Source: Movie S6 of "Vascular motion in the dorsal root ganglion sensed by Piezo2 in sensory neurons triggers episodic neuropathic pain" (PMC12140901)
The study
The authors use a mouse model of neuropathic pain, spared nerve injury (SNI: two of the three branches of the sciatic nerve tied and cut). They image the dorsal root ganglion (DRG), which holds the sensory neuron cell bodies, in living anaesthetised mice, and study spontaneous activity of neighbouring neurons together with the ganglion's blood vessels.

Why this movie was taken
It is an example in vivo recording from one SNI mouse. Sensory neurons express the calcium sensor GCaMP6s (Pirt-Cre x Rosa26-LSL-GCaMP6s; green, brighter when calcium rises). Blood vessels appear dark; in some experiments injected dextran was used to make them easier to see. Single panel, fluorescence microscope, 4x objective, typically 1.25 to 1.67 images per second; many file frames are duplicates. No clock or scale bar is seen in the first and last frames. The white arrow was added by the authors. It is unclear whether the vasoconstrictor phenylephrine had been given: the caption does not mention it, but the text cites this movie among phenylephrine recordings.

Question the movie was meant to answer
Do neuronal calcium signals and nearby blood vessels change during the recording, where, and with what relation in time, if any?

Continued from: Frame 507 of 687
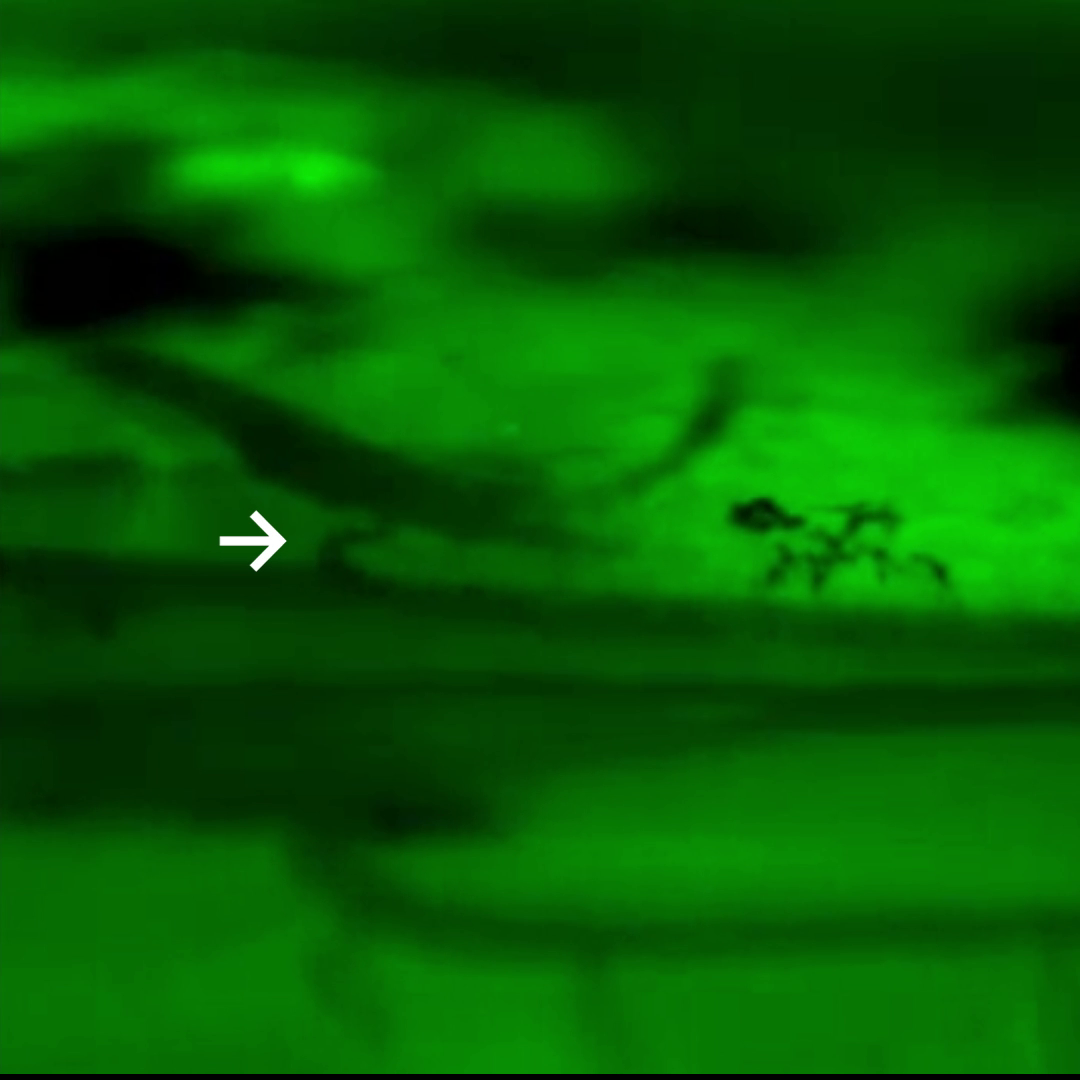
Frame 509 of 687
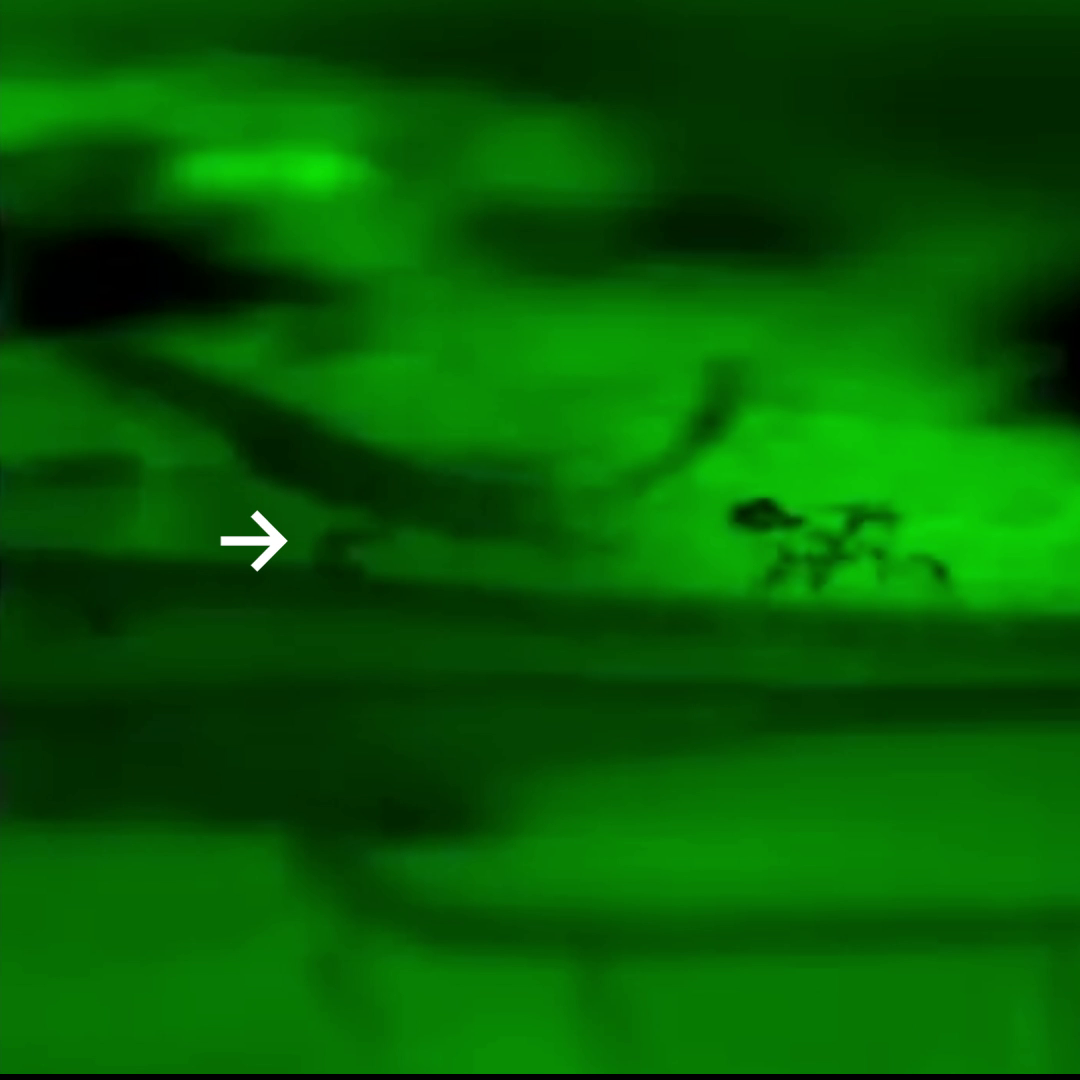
The sensory neurons stay silent over this short step. GCaMP6s rises in no soma at the junction of trunk and curved branch, along the trunk, near the hooked branch or around the melanocytes, so the quiet period simply continues.

The slight smoothing of the hooked branch's foot described last is not confirmed. The foot again appears as a compact dark patch, much as it did in the earlier softened frame at 445, while fine detail softens across the whole field and the pinpoint beside the trunk disappears. Mural cells or inflow could in principle reshape a small vessel quickly, but a reversal that coincides with field-wide blurring is more likely a loss of image detail. The branch still holds blood, and the trunk and curved branch keep their calibre, so there is no sign of general constriction or dilation.

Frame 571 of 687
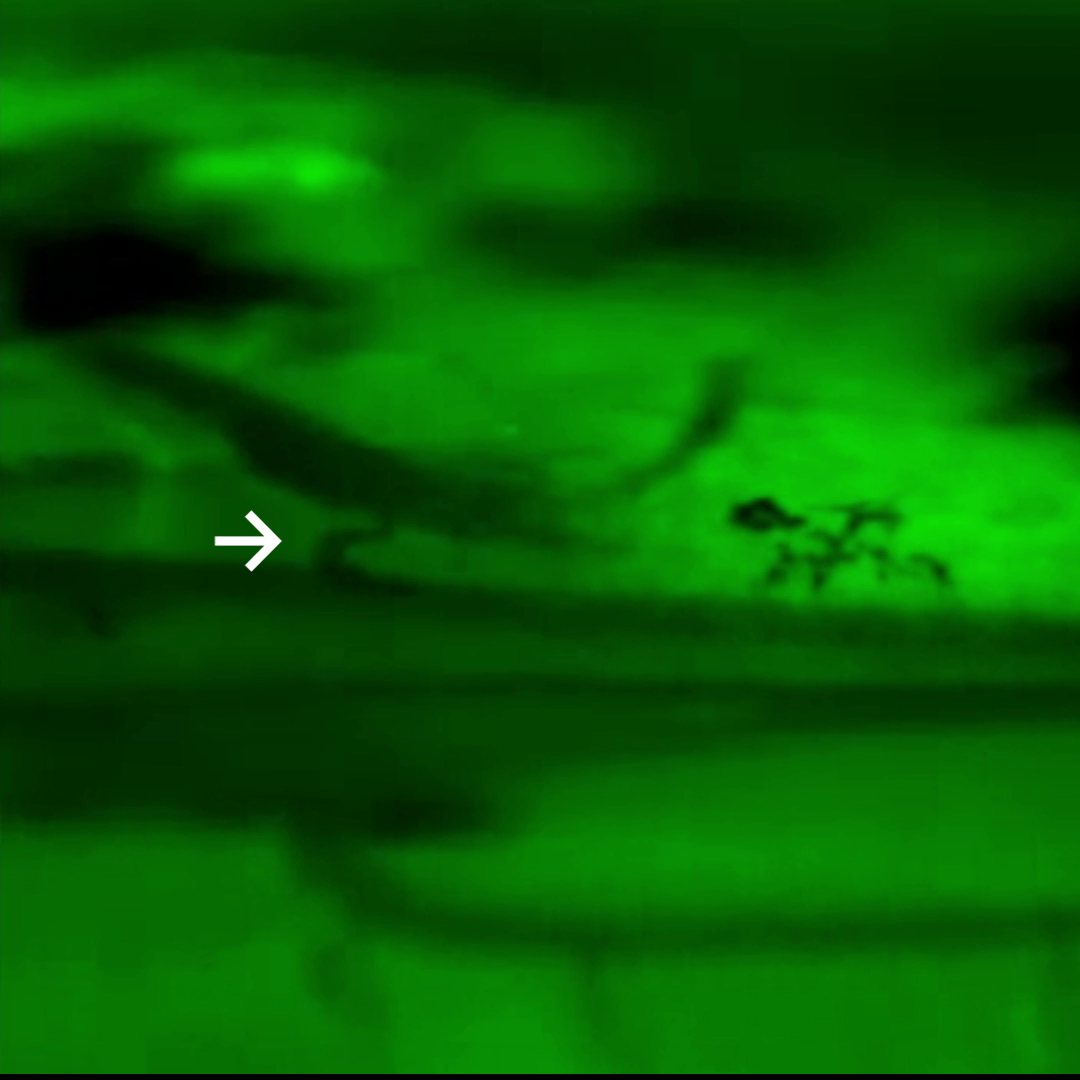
The hooked branch and the adjoining part of the long vessel darken late in this interval. The branch keeps its compact foot until about frame 543; from about 545 the foot becomes darker and its edge smoother, and by 571 a dark band runs from it along the upper margin of the long vessel. More blood in this segment, from relaxed mural tone or higher inflow pressure, would look like this, but slight movement of the vessel is also possible, because the branch does not measurably widen and its surroundings have slowly dimmed. The trunk and curved branch keep their calibre, so the change is local.

The sensory neurons stay silent for nearly all of this: no soma beside this branch, along the trunk or at the junction loads calcium, and the pinpoint beside the trunk only regains sharpness. In the last frame a very faint glow begins between the curved branch and the melanocytes, too weak to call firing by itself. The earlier firing also followed a darkening of these vessels, so the next frames are a useful second test.

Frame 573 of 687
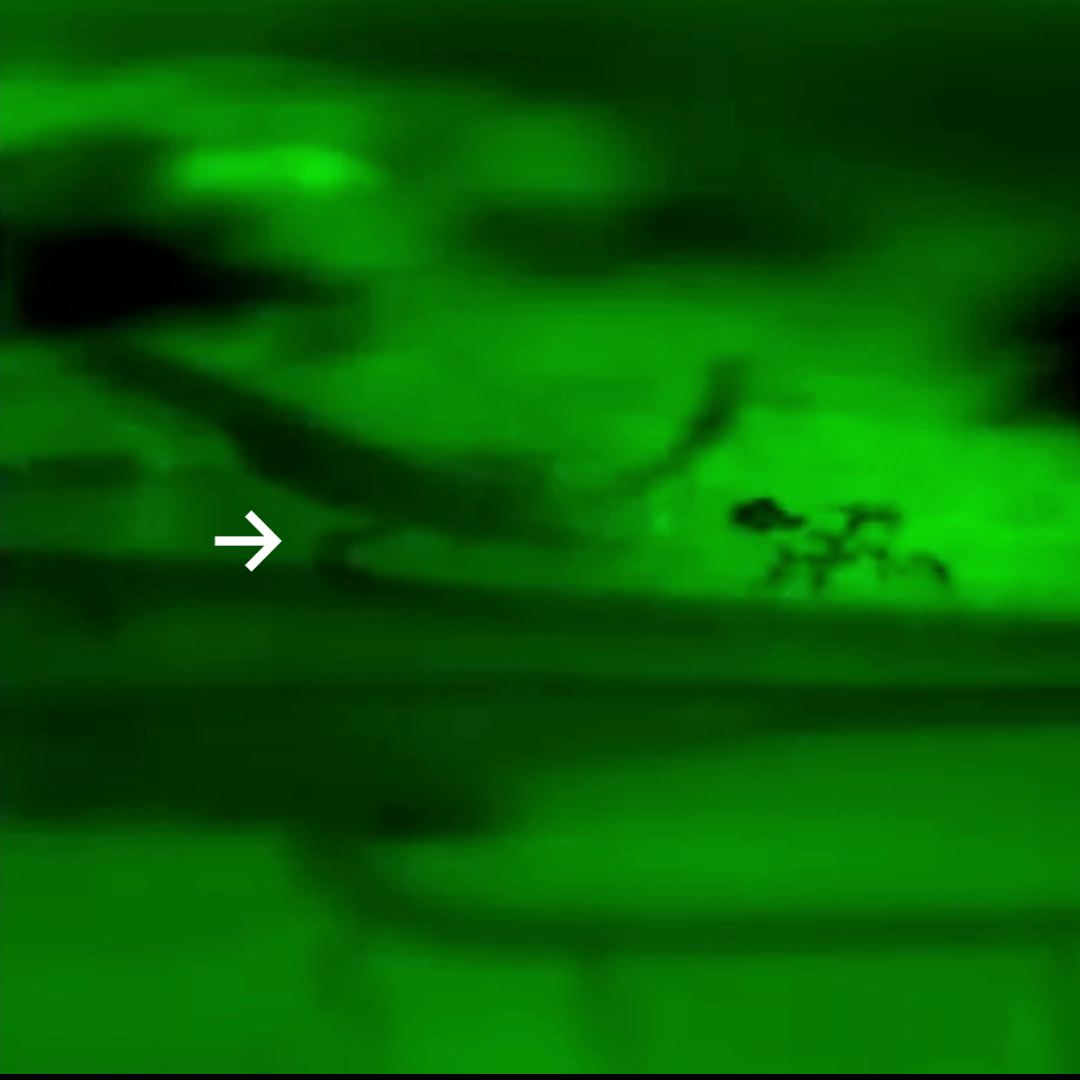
A sensory neuron probably fires weakly, ending the long silence since the cluster burst. Between the curved branch and the melanocytes, a GCaMP6s glow that was just detectable at 571 is now a clear spot about the size of a soma. It started before the field softened and brightens while other fine detail is lost, so blurring does not explain it, and calcium entry during a new burst is the likelier cause. It is far dimmer than the cluster's cells, perhaps because the cell fires few spikes or lies out of focus. It lies near the melanocyte end of the area that fired before, but matches none of the recruited somata, so it is probably a different cell.

The hooked branch stays dark and the trunk keeps its calibre. The darkening of the branch and the adjacent long vessel began only about 25 frames earlier, so a vascular influence is again possible in its timing. The cell lies far from that segment, however, and one weak transient cannot show a link.

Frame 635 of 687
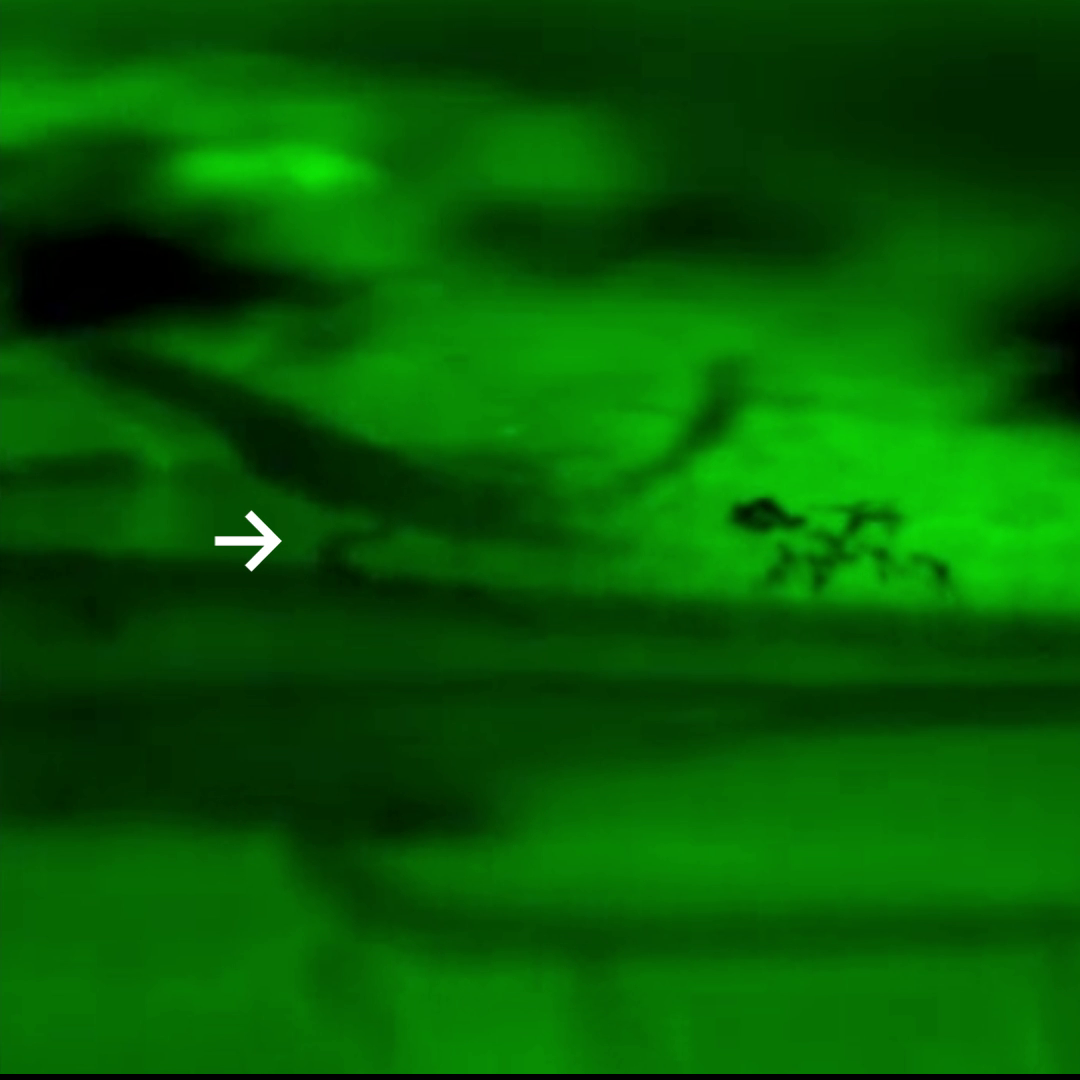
The sensory neuron near the curved branch clears its calcium. Its GCaMP6s spot peaks by about frame 575, has lost roughly half or more of its signal by 577 to 583 and leaves a faint residue until about 605. A fast rise and slower fall in a soma-sized spot fit a brief burst of a few spikes, although at this strength a small contribution from image noise remains. No other soma along the trunk, at the junction or around the melanocytes joins, so this time one active cell did not recruit a cluster.

The hooked branch is a broad, smooth arc until about 599. From 601 to 635 it looks paler and slimmer, with a pale fringe on the side facing the arrow. Mural cells contracting could slim a vessel, but the drawn arrow jumps toward the branch at just this moment and the fringe appears where its tip had come closest, so the overlay probably disturbed the picture and I would not read this as constriction. The trunk and curved branch keep their calibre.

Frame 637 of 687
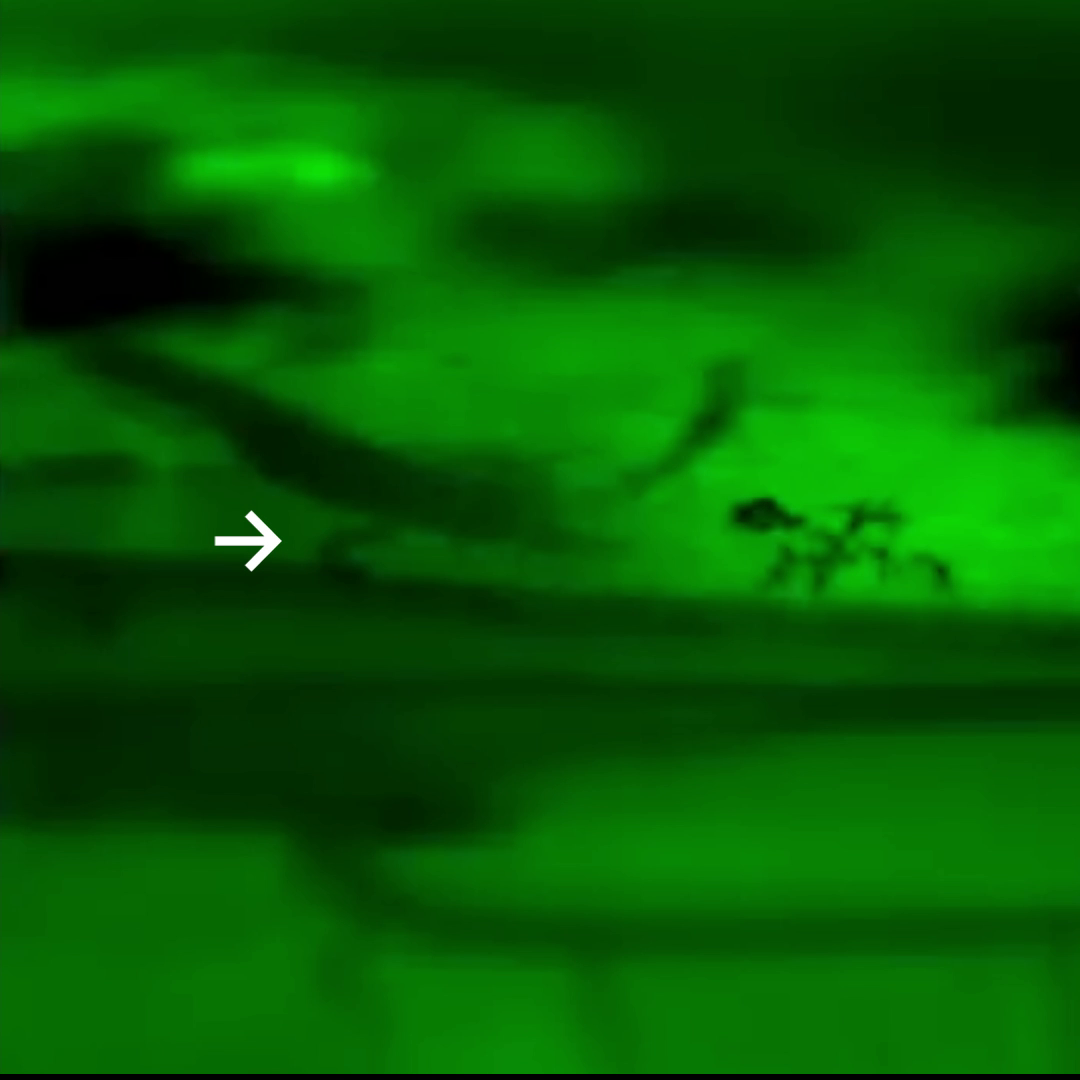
The sensory neurons stay silent over this short step: no soma loads calcium along the trunk, at its junction with the curved branch, near the hooked branch or around the melanocytes. Their membrane potentials are probably still below burst threshold, though one or two new images add little to that test.

The pale fringe beside the hooked branch is gone and its lower arc looks broad and dark again, while its upper link fades as fine detail softens across the whole field, taking the pinpoint beside the trunk with it. The slim form seen just before was therefore probably an image disturbance near the arrow and not mural cells closing the vessel. The trunk and curved branch hold their calibre. This softening returns at regular intervals, and no spot appeared at the site of the weak transient at any other such moment. That supports a calcium signal there at frame 573, in a cell that fired only weakly.

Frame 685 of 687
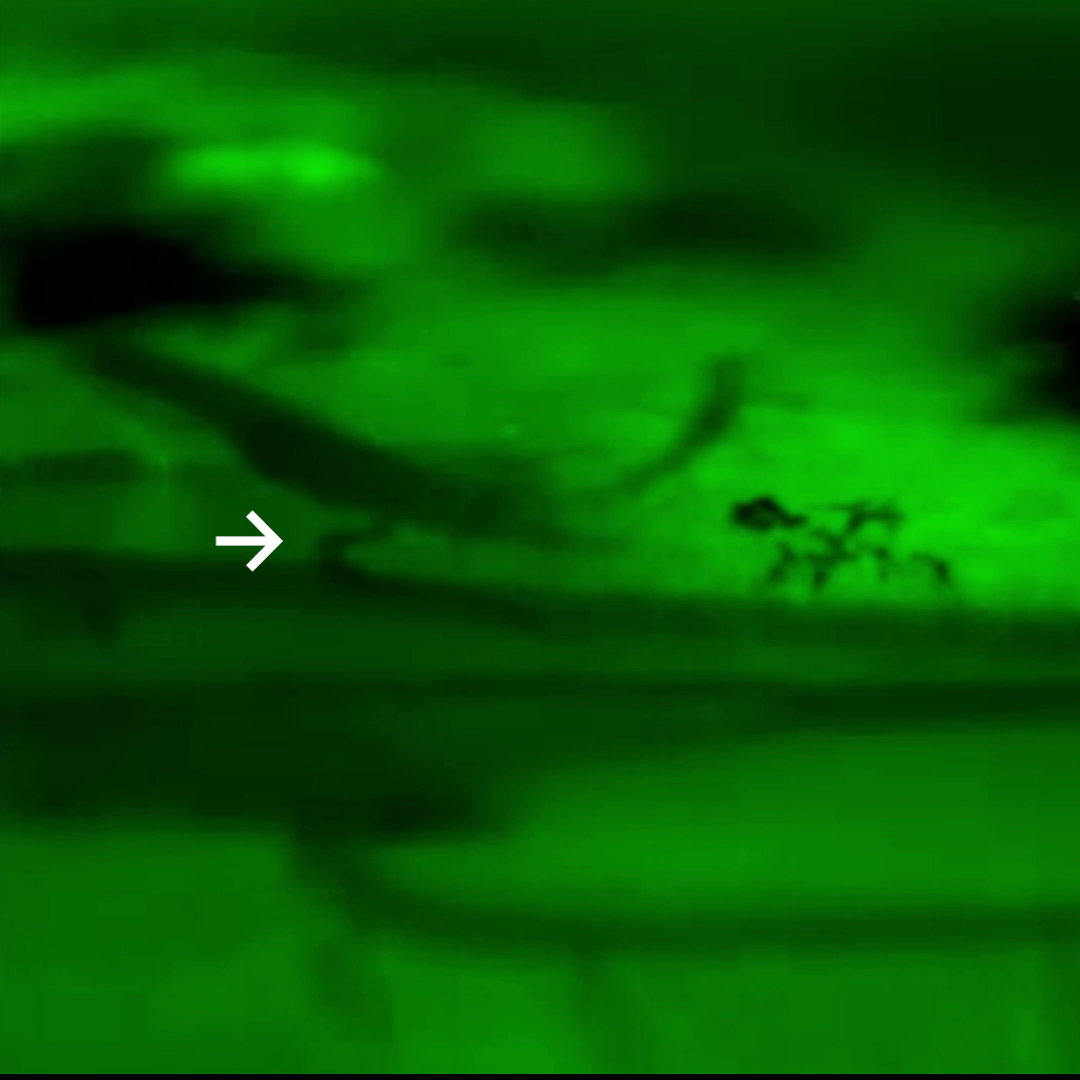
The sensory neurons stay silent to almost the end of the recording: no soma loads calcium along the trunk, at its junction with the curved branch, near the hooked branch or around the melanocytes. The two elongated patches also hold nearly steady, and the diffuse baseline has faded by about a tenth since the start without any cell standing out, as bleaching or slow drift would cause. All strong firing thus falls in one early episode, with one weak, solitary transient near frame 573, so excitability was probably raised only transiently.

The hooked branch still holds blood. Its bend and its link up toward the trunk are clear by about frame 645 and then keep their shape, so its slim look before 637 did not last. The trunk and curved branch keep their calibre.

Darkening of the branch and adjoining long vessel preceded the early firing, and a later darkening from about 545 preceded the weak transient, but that second case brought no cluster and its cell lay far away. A local vascular trigger therefore remains possible, for instance if neurons respond only when already near threshold, but this recording shows no repeatable coupling.

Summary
Sensory neuron cell bodies in the ganglion lie among blood vessels whose calibre depends on mural cells. After nerve injury some neurons fire without stimulation, loading calcium that GCaMP6s reports. Here strong firing formed one early episode. Before it, from about frame 63 to 101, the dark margin of the long vessel below the hooked branch lengthened toward the junction of trunk and curved branch, and by about 125 the foot of the hooked branch was darker and broader. Two neighbouring neurons at the junction then fired in turn (about 127 to 165), and the second fired again from 183. Between about 195 and 235 roughly fifteen somata were recruited in staggered order, broadly outward from that cell and last near the hooked branch. They faded one by one, reaching half between about 217 and 281, and were dark by about 305. One weak, soma-sized transient followed near 573 and recruited no other cell. The hooked branch stayed visible, darkening again from about 545; trunk and curved branch kept their calibre. The tissue crept slowly throughout, and diffuse glow built up beyond the curved branch. Duplicated frames prevent reliable conversion to seconds.

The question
The movie answers this partly. It answers the neuronal half clearly: neighbouring neurons fire at the trunk's junction end and toward the hooked branch (frames 127 to 305, best at 235), and are silent at 1, 381, 509 and 685. The vascular half is weaker. A local darkening of the long vessel and the branch's foot comes before the first firing by some 25 to 60 frames and holds up in softened as well as sharp frames; blood filling or slight displacement could cause it. The trunk's junction end pales during the cluster (251) and is dark again by 315, which could be brief narrowing or overlying somata. A second local darkening (545 to 571) precedes only one weak and distant transient. Vascular precedence is therefore suggested once and not convincingly repeated; cause and any phenylephrine effect cannot be judged.

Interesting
First, the neurons start one by one and also fall quiet one by one, most after a burst of about 30 to 50 frames at half height. This suggests that a local signal such as potassium or ATP recruits cells, each then running its own burst, with no need for a common drive to be withdrawn. I am fairly sure of the pattern, unsure of the cause. Blocking gap junctions or P2 receptors during faster imaging would test it; in other mice P2 blockers do reduce ATP-driven excitation of these neurons (PMC9330736).

Second, the blood column in the long vessel seems to advance toward the future firing site before any neuron lights up. This could be local dilation, redistribution of flow or vessel displacement, and confidence is moderate for the darkening but low for its cause. Line scans of labelled plasma, with motion correction and a mural-cell calcium sensor, would separate these.

Third, strong firing is confined to one small patch, while tissue elsewhere only glows steadily. The patch could hold injured neurons or share a vascular territory, although it may simply be the best-focused region. I am moderately sure of the confinement. Retrograde labelling of cut axons, volumetric imaging and perfusion mapping would distinguish these.

